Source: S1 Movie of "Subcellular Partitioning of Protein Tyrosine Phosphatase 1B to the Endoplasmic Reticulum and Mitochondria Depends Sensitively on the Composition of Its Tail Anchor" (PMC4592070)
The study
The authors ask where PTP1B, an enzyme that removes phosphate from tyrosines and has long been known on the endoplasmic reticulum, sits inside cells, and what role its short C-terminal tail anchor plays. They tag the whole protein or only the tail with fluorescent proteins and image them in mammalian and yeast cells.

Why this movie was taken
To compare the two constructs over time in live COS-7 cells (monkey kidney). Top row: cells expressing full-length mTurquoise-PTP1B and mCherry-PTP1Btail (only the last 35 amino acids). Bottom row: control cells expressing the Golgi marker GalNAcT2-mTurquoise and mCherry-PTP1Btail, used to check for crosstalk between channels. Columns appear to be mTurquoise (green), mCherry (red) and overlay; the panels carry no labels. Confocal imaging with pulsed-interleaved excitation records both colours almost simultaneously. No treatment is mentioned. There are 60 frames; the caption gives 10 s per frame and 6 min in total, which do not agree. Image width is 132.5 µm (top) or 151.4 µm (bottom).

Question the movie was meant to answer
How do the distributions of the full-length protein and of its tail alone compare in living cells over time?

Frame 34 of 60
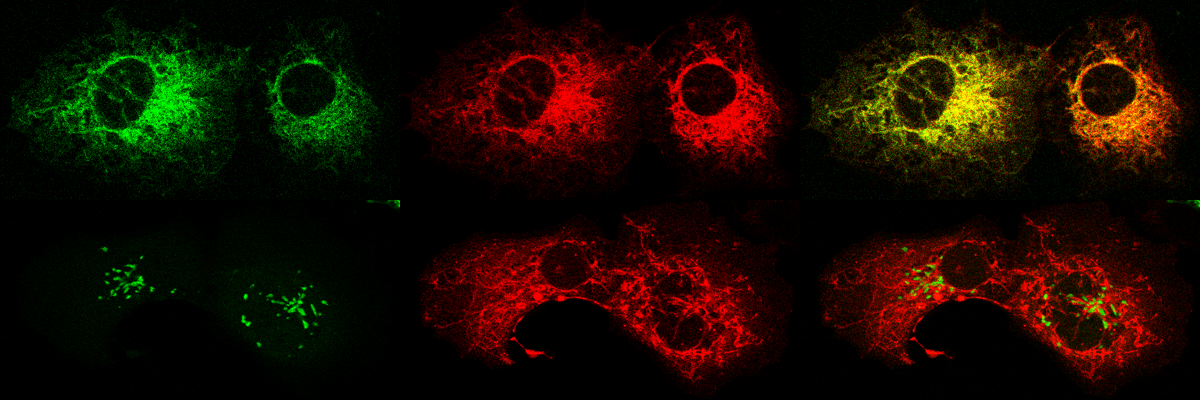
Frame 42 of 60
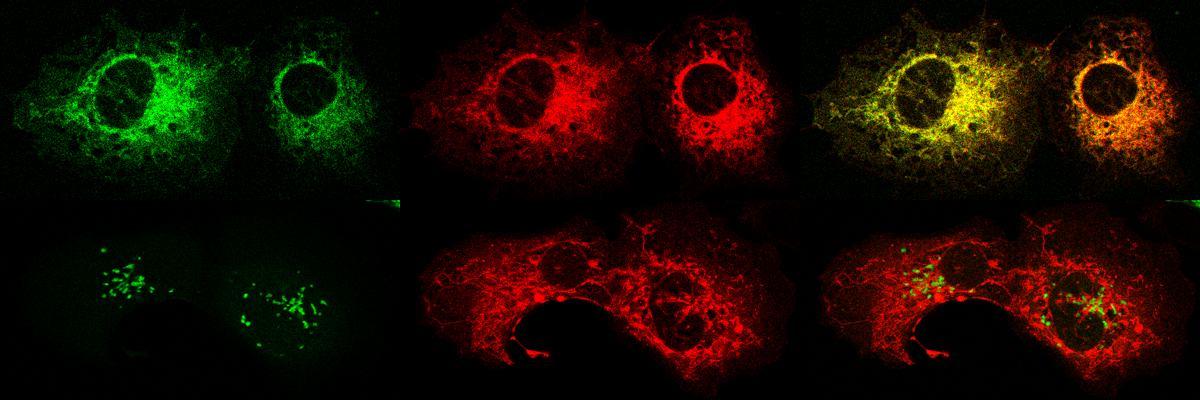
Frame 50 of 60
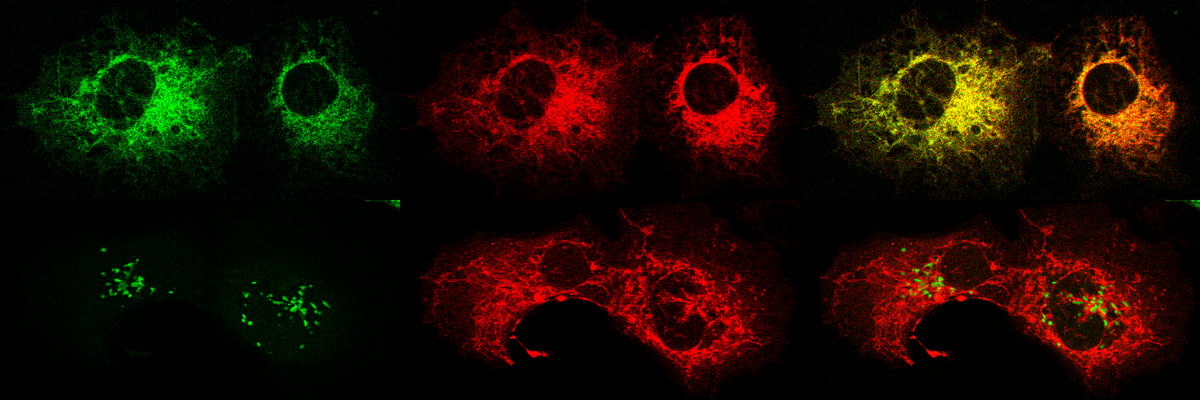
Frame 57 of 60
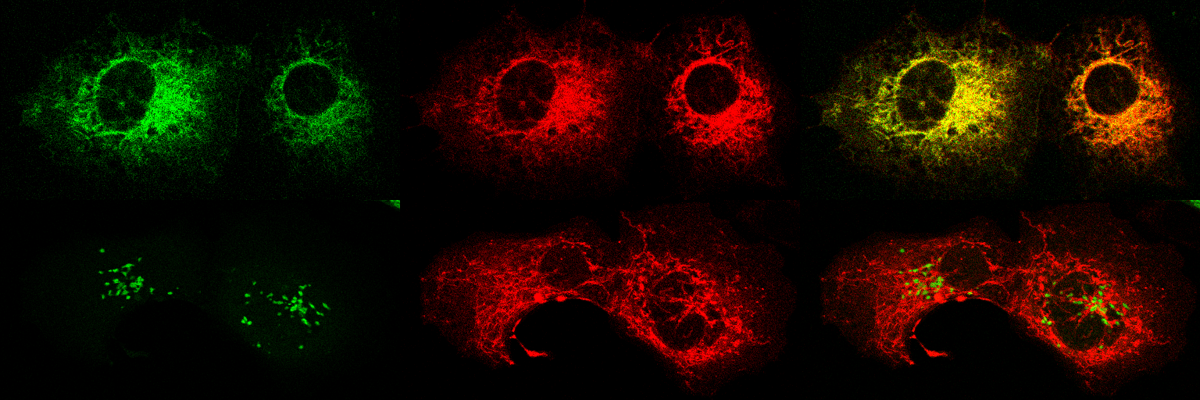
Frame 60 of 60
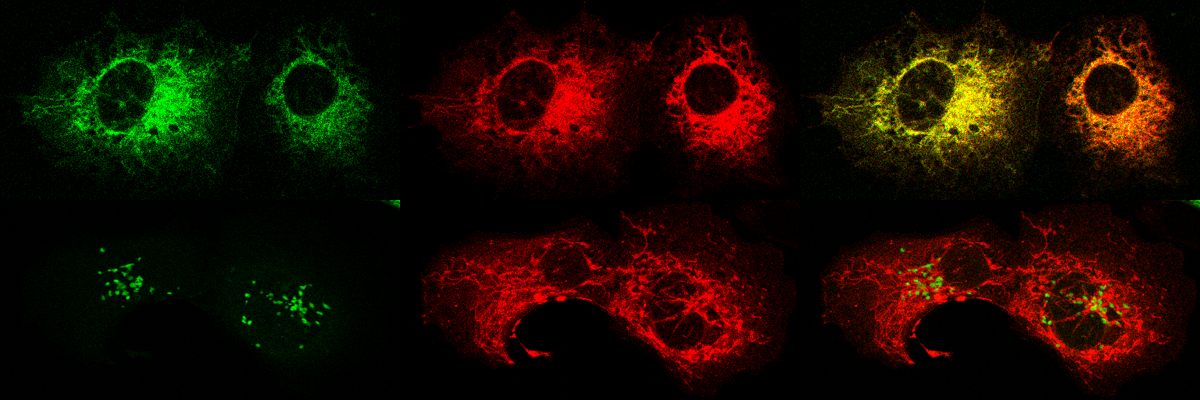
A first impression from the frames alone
Thick curved strands with apparent free ends carry both full-length PTP1B and its tail. Late in the movie the membrane beyond the nuclear cap resolves into separate thick strands that coil and straighten between frames, unlike the fine lace elsewhere. Polygonal ER tubules mostly end in junctions, so thick worm-like bodies with free ends raise the possibility of mitochondria carrying full-length protein as well as tail. A mitochondrial pool of the whole enzyme would place a tyrosine phosphatase on a second organelle. Sparse ER tubules in a thin lamella, or a focus change that resolved them, remain equally possible.

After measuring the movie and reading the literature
Bright curling strands carrying PTP1B: probably mitochondria
In one live monkey kidney cell, bright curling strands carry both the whole enzyme PTP1B and its short tail; they are probably mitochondria, where the same paper already reports PTP1B, but no organelle marker was imaged here and they are not thicker than the nearby membrane lace.

PTP1B is held in membranes by a short tail. The first reader saw thick curved strands with free ends beyond the nucleus of the upper right cell, late in the movie, and asked whether they might be mitochondria carrying the whole enzyme as well as its tail.

First, what cannot be tested: no mitochondrial or ER marker was imaged in this cell and there is no z-stack, so the organelle is inferred.

The strands are real and carry both constructs. One is looped at frame 55 and opens into an S by frames 58-60. All 7 of 7 late segments traced, from one cell and three frames, are brighter than their flanks in red and green. Fine detail in the two colours correlates at 0.60 within a frame and 0.22 five frames apart. Red does not leak into green: the slope is 0.006 in the control row against 0.24 here.

Three parts of the description fail or are unproven. The strands are not thick: 7 of 7 have widths at the 22nd to 51st percentile of randomly traced lace in this and the neighbouring cell. They stand out by brightness, above 99% of the outer-lamella lace seen earlier, though less so against the left cell's lower periphery (78-97%). They are not only late: dimmer ones appear at frames 1, 5, 9, 21 and 45. Free ends are not shown; end counts do not rise, and inner ends often merge with perinuclear signal. In green, only 3 of 7 exceed the 95th percentile of random bright paths.

Mitochondria remain the best explanation, about 65% likely. Wild-type PTP1B or its tail labels bright Tom20-positive worms over a fainter network in Fig 2, S2, S10 and S11A, and electron microscopy puts both constructs on the outer membrane. The main rival, sparse ER tubules, is about 25%: a tail mutant reported as ER-only also makes bright curving tubules in a thin lamella (S9A), so shape does not decide. ER wrapped round mitochondria takes the rest (S4).

Either way the biological point is the paper's own. Its title and abstract say PTP1B is on mitochondria as well as ER, its text cites this movie for the overlap of protein and tail, and its correction credits an earlier report. What is left is a description of one moving strand. I score it low.

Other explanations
1) Sparse or bundled ER tubules, about 0.25. For: width like lace, 7 of 7; joins to perinuclear mass; S9A look-alike with an ER-only tail; ER carries both constructs. Against: brightness well above nearby lace, coil and loop, Tom20-positive look-alikes with the wild-type tail.
2) ER wrapped on mitochondria or overexpression aggregates as the main signal, about 0.10. For: Fig 3A and S4. Against: cannot be separated at this resolution, untested.
3) Focus or position change explaining only the 'late' look: likely, but inferred; strands exist from frame 1 and contrast changes little.
4) Red-to-green bleed-through: excluded by the control row. Display saturation: 0.05% of lamella red pixels, rejected.

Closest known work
PMC4592070, the source paper (opened): same cell line and constructs, with marker images that identify PTP1B on mitochondria; differs in that markers are in other cells (S2 fixed, by its Methods) and this strand is not singled out. Left as new: only a description of one strand coiling, organelle unproven.
PMC4849709, its correction (opened): says O'Donovan et al. 2013 earlier reported PTP1B on mitochondria in leukaemia lines with MitoTracker; the O'Donovan paper itself was not found and not opened.
PMC3360045 (not opened): ER-bound PTP1B at cell contacts; no mitochondria in the opening shown.

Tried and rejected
Width as organelle test: against 'thick', 7 of 7 at the 22nd-51st percentile of lace; also only 2-3 pixels. Skeleton end counts: noisy, no late rise. Contrast index for late onset: small change. Green/red ratio: confounded by saturation. Green ratio against random paths: only 3 of 7 above the 95th percentile, because random paths also fall on strands and real membrane. S2 Movie: wrong modality.

